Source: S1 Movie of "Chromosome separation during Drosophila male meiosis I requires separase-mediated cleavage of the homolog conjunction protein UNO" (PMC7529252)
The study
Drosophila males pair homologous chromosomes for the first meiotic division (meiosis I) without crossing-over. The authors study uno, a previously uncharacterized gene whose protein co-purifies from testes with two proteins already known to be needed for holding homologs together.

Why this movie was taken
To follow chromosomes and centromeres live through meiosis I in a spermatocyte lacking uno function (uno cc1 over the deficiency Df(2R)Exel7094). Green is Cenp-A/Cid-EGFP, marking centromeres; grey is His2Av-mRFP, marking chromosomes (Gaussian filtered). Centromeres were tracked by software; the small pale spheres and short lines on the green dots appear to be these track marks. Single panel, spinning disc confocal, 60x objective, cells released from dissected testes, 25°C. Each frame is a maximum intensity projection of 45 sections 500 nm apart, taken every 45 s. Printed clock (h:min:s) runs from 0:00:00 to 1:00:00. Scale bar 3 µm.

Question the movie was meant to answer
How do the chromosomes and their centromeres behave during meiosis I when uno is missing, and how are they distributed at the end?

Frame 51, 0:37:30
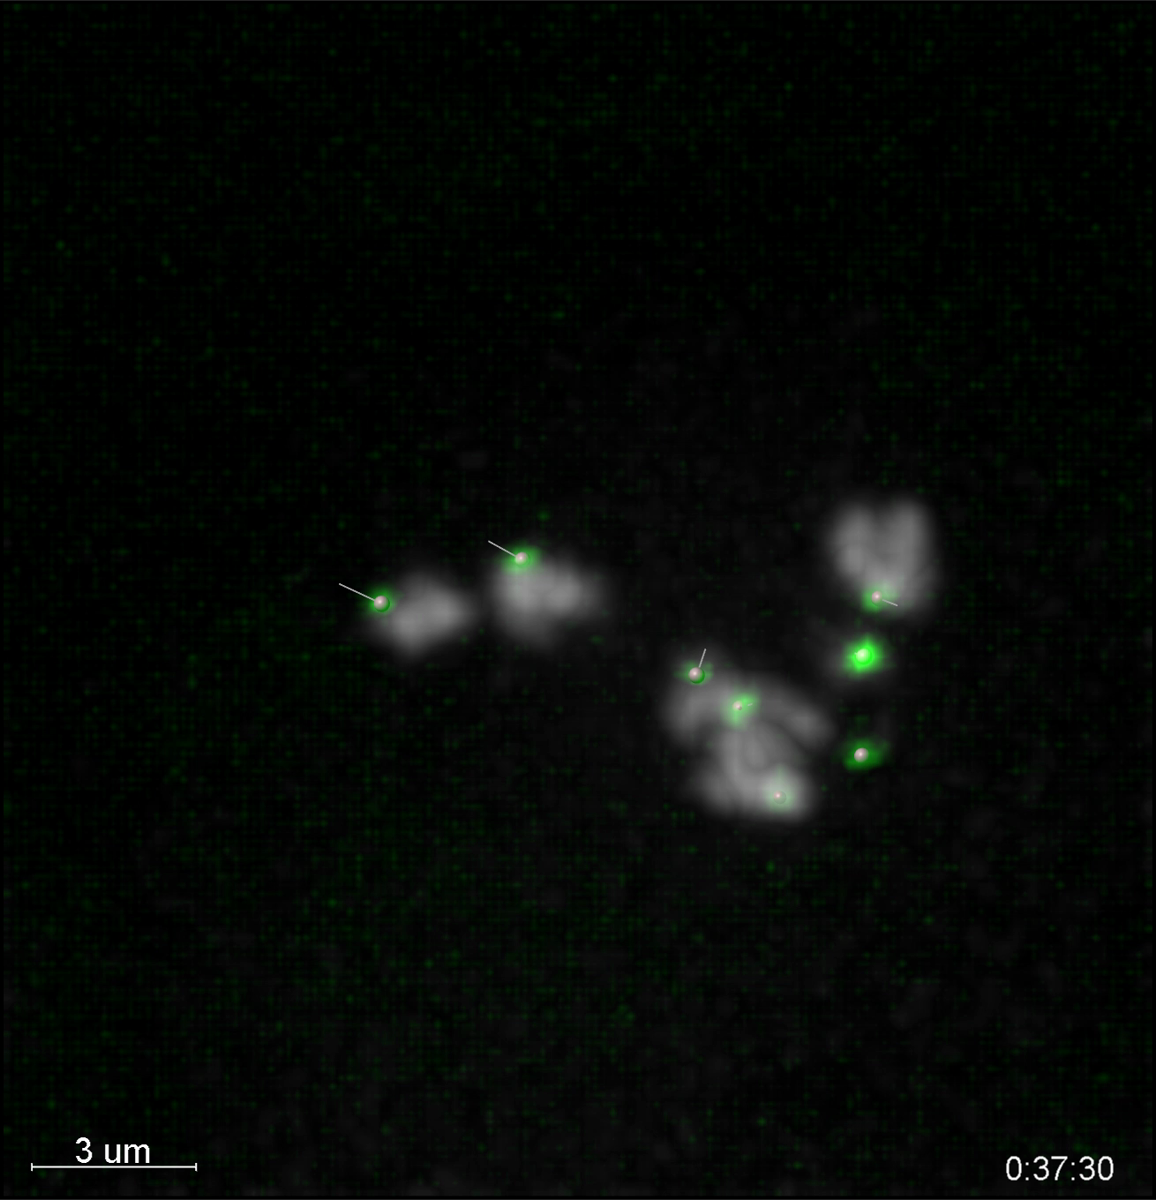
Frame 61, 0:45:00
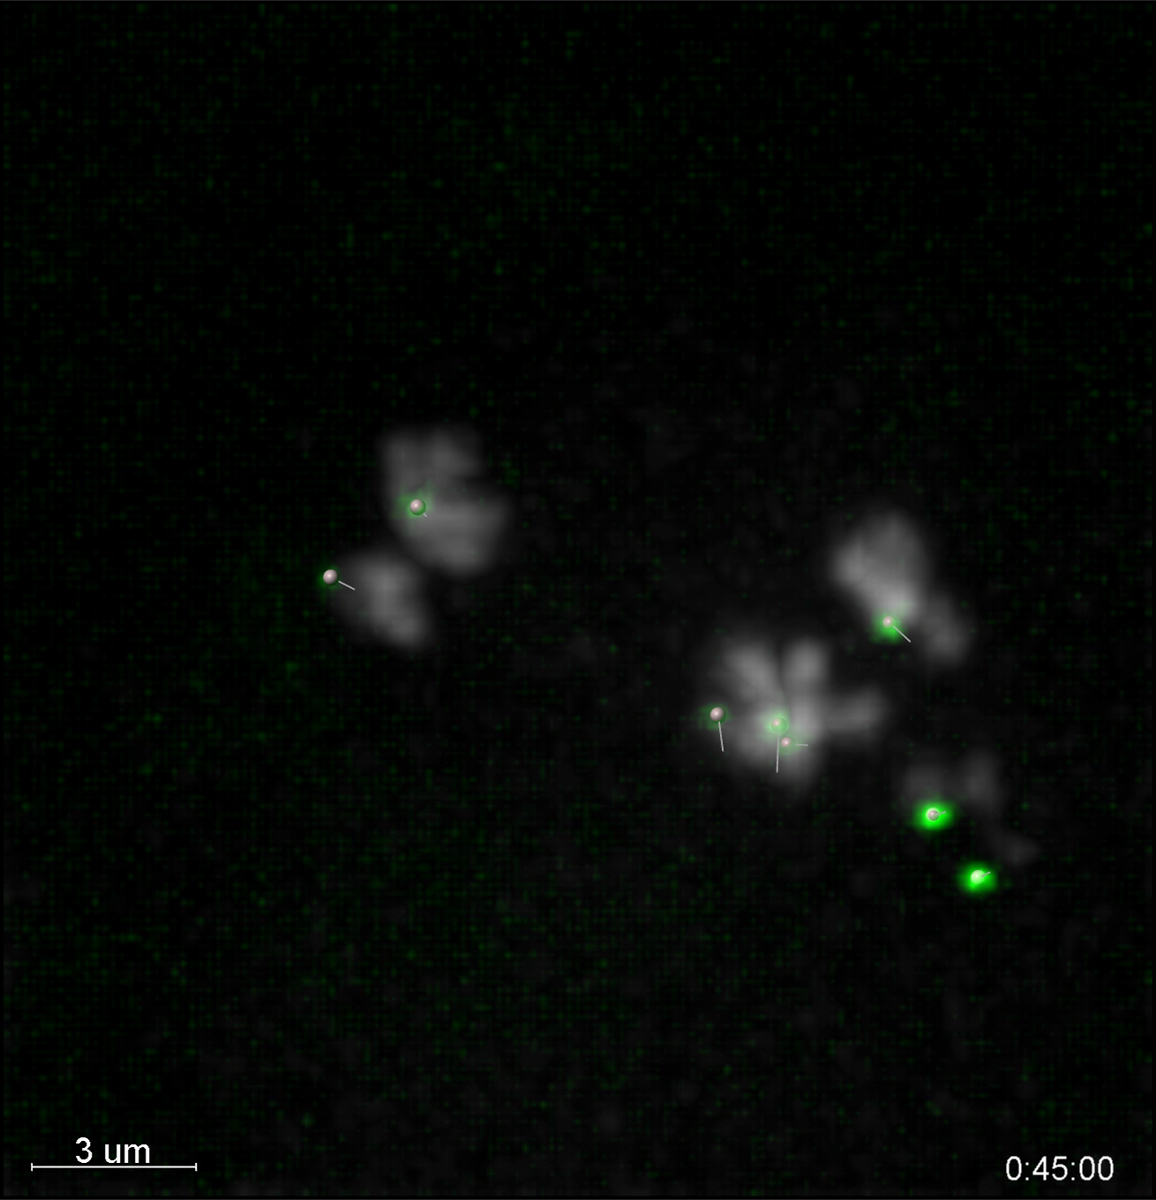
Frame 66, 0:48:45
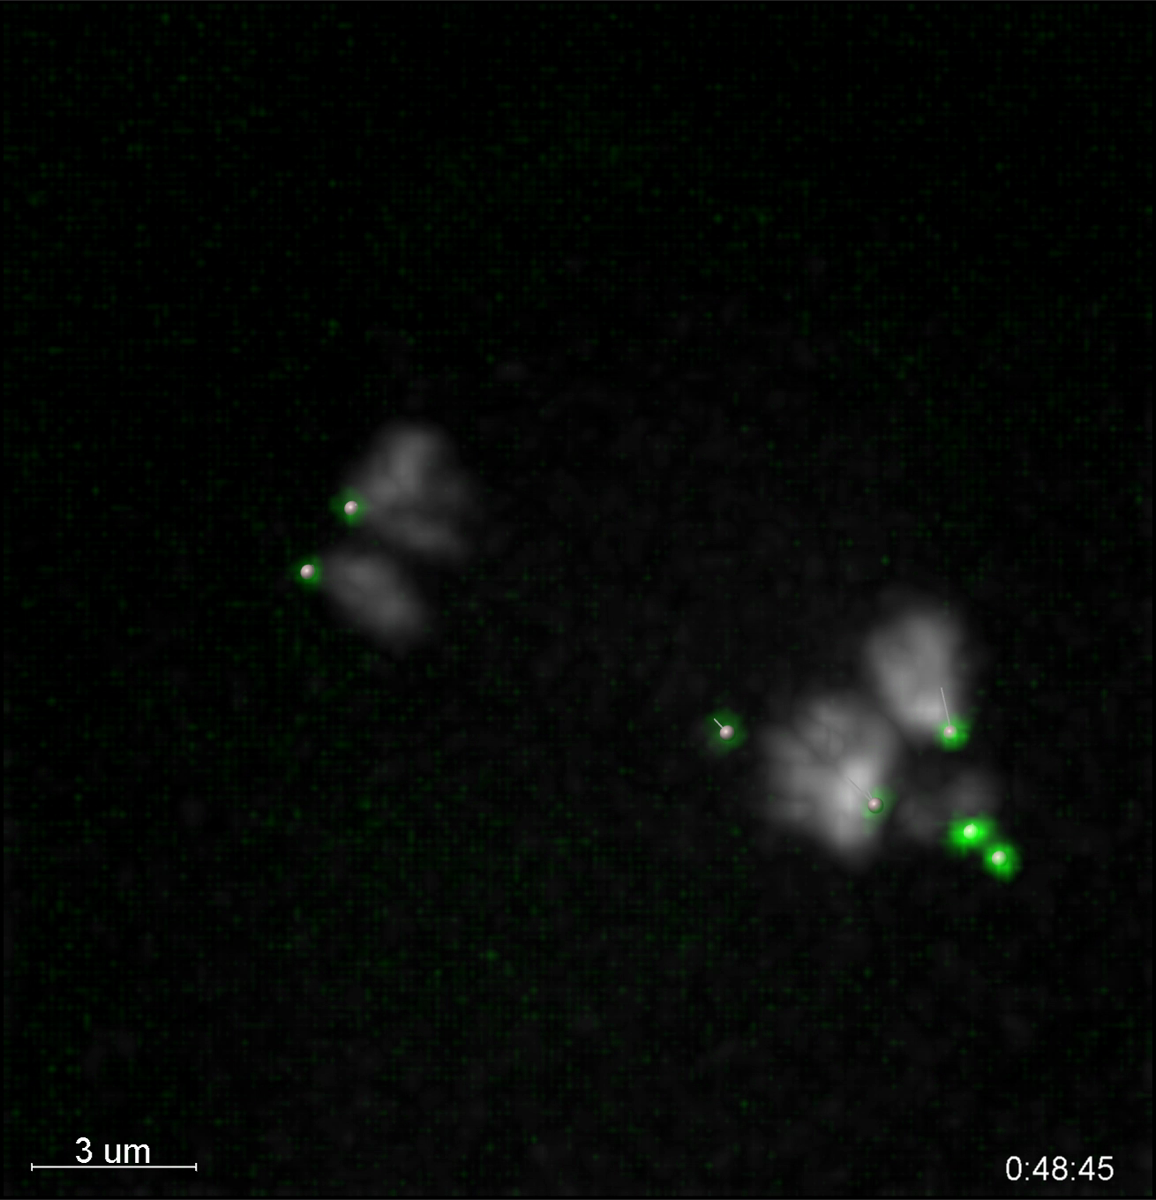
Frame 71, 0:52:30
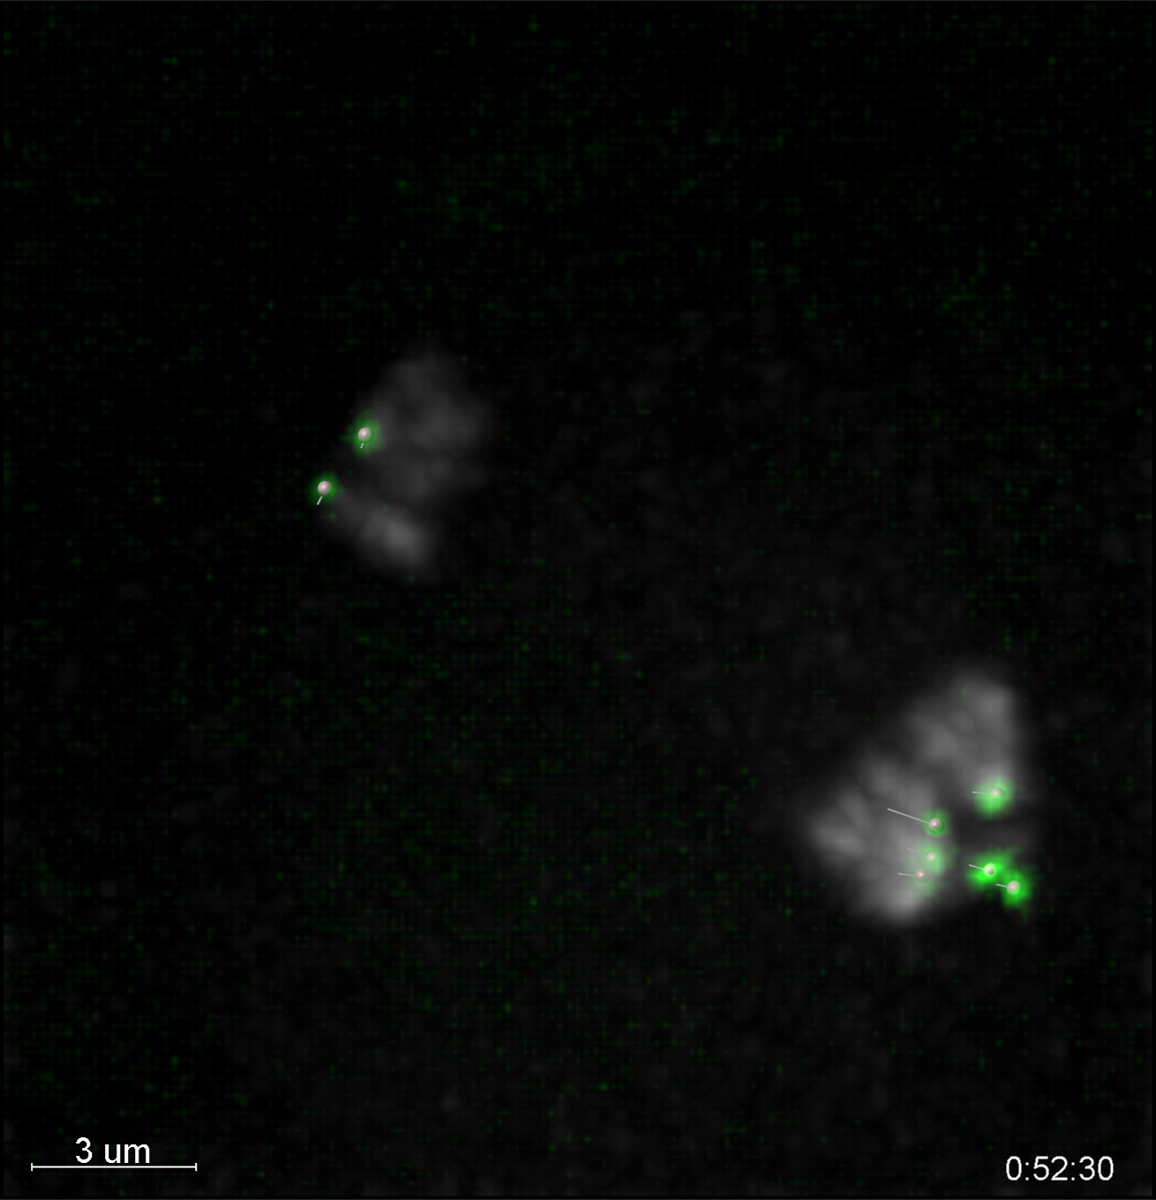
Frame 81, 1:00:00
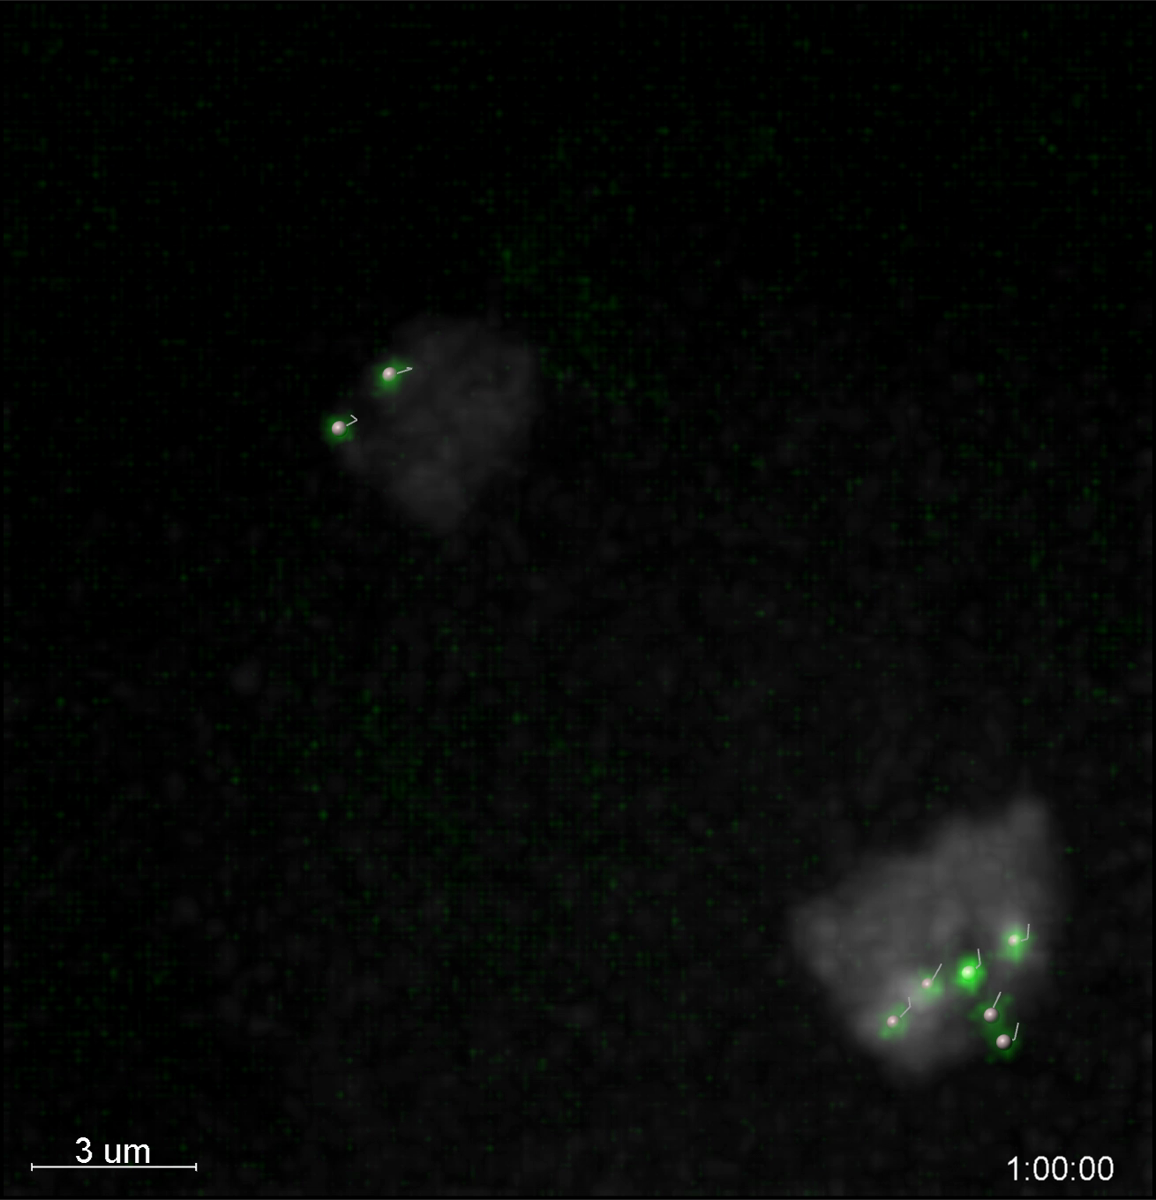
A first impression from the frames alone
Univalents have no homolog link to cut, yet they begin sustained poleward travel only at anaphase. Seen: until about 0:45:45 the autosomes hover with arms radiating in several directions around their centromeres, although these centromeres have been free of partners for over 20 minutes. By 0:48:00–0:48:45 the centromeres lie at the outer edges, arms trail as fans, and the groups part for good. Known: anaphase I normally starts when separase ends the homolog linkage. Inference: here there was no linkage to release, so a second anaphase change must turn hovering into poleward motion. Falling Cdk1 activity that weakens polar ejection or changes kinetochore behaviour is a candidate. Unlinked chromosomes separate this switch from linker cleavage.

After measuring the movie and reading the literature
Half of unpaired chromosomes move poleward late
In one fly sperm-precursor cell whose chromosome partners are not held together, four of eight centromeres began steady outward movement only late, near the expected start of anaphase, while the other four had moved outward minutes earlier; closely related mutants were already known to behave this way.

Male flies hold homologs together with a linker that separase cuts at anaphase I. Without uno there is no lasting linker, and eight single chromosomes wander on the spindle. The first reader noted that some leave for the poles only near 0:46 and inferred a second, linker-independent anaphase switch.

The decisive tests, 3D tracks with labelled poles and a cyclin clock, cannot be run here. What can be seen is the movement of eight centromeres in one cell, tracked by hand in projection.

Half of them fit. Three large chromosomes of the future six-centromere group stood nearly still along the spindle from 38 to 45 min, then moved outward at 0.40-0.50 µm/min, breaking pace at 45:00-45:45. A fourth centromere, without visible chromatin, waited until about 48:45 and ran faster. Radiating arms became trailing fans by 48-49 min, by eye.

The other four do not fit. The two left and two outermost right centromeres moved apart at about 0.3 µm/min each from 38 to 45 min, then nearly stopped. Measured from the left pair, the three large chromosomes only quicken from 0.36 to 0.51 µm/min. The pattern is two-step: the outer four spread, then the central ones catch up. The first step may be spindle elongation, in which case anaphase may have started earlier than the reader thought. The source paper itself says most univalents settle near the poles before anaphase.

Chromatin starts to smooth near 53 min, 8-10 min after the late break, close to the interval the same laboratory uses to place anaphase in mnm mutants. That study already sorted univalents into about a third that go poleward before the transition and others that stay central until exit, some then carried slowly to a pole. This cell fits that scheme. In control movie S5 one homolog pair separates at 3.8 µm/min, about 1.9 per centromere, so three of the four late univalents are several-fold slower; the fourth, at 1.2, is nearer to normal.

The premise that univalents need no linker cleavage is sound but not new: depleting separase in mnm mutants left meiosis I unchanged. Whether falling Cdk1 weakens polar ejection is untested, and attachment to both poles explains late departure equally well or better.

Verdict: a real, selective late movement of 4 of 8 centromeres in one cell, of a kind already described in closely related mutants. Only the timing and speeds in this uno cell are added.

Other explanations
1. Falling Cdk1 weakens polar ejection or changes kinetochores (first reader): about 0.25 as the dominant cause, overlapping with the best explanation. For: arms change from radiating to trailing around 45-49 min (by eye). Against: the fourth late centromere waited 3-4 min more; no marker.

2. Spindle elongation followed by chromosome-to-pole movement: about 0.3, compatible with either. For: left and outer right groups move apart symmetrically at 38-45 min, then stop, and the central chromosomes then catch up. If so, anaphase could have begun at about 38-39 min and the late movers would simply lag. Against: this would put anaphase 14 min before decondensation, longer than the roughly 10 min in mnm.

3. Cytokinetic flow or furrow: about 0.15 as the main early driver, likelier after 51 min. For: suggested for kinetochore-less chromosomes. Against: centromeres lead and arms trail from 48 min.

4. Whole-figure tilt: under 0.05, since outer distance is constant while lagging centromeres catch up. Local tilt stays open without depth.

5. Chance prometaphase jumps: about 0.1. The three breaks fall within 0.75 min, but these chromosomes are neighbours and may count as one event.

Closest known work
Nearest: PMC5957430 (read in part). mnm and tef univalents were tracked; rapid jumps fade to a metaphase-like period; 32% of 96 univalents in mnm go poleward before the inferred transition and the rest stay equatorial until exit. Same: unlinked univalents, mixed early and late movement. Differs: mnm/tef not uno; its Fzy/Cdc20 test was for sister-centromere splitting, not poleward onset. What is left as new: only the per-centromere timing and speeds in one uno cell.

PMC4847790 (read in part): separase depletion in mnm mutants gives no phenotypic change in meiosis I; univalents are distributed randomly. This answers the first reader's separase test at the level of outcome, not velocity.

PMC6538143 (passages read): same description of mnm univalents, nearly word for word.

PMC9767379 (passages read): premature UNO loss gives univalents, delayed anaphase, random segregation.

Leads seen only as search openings, not opened: PMC9302971 (KIF22 inactivation in anaphase), PMC6706241 (Cdk1 and B-type cyclins in Drosophila anaphase).

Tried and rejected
Automatic green-excess detection lost centromeres over bright chromatin, so tracking was by hand for frames 48-72 and a few later ones. A broken line against one speed: midpoint-referenced SSE fell from 3.98 to 0.27; position from the left pair only from 1.20 to 0.50. I suspected the midpoint break was made by the outer pair's pause; the fixed image frame still shows it (0.06 to 0.46 µm/min, break 45:45), but the all-centromere mean and the left pair show a weaker change. Whole-figure tilt rejected by constant outer distance. Left-group chromatin values after about 49 min (shrinking mask) and the frame 67 brightness outlier were not used. S2 and S6 have no centromere marker and no univalents. Search for non-degradable cyclin B found no direct test in fly spermatocytes.

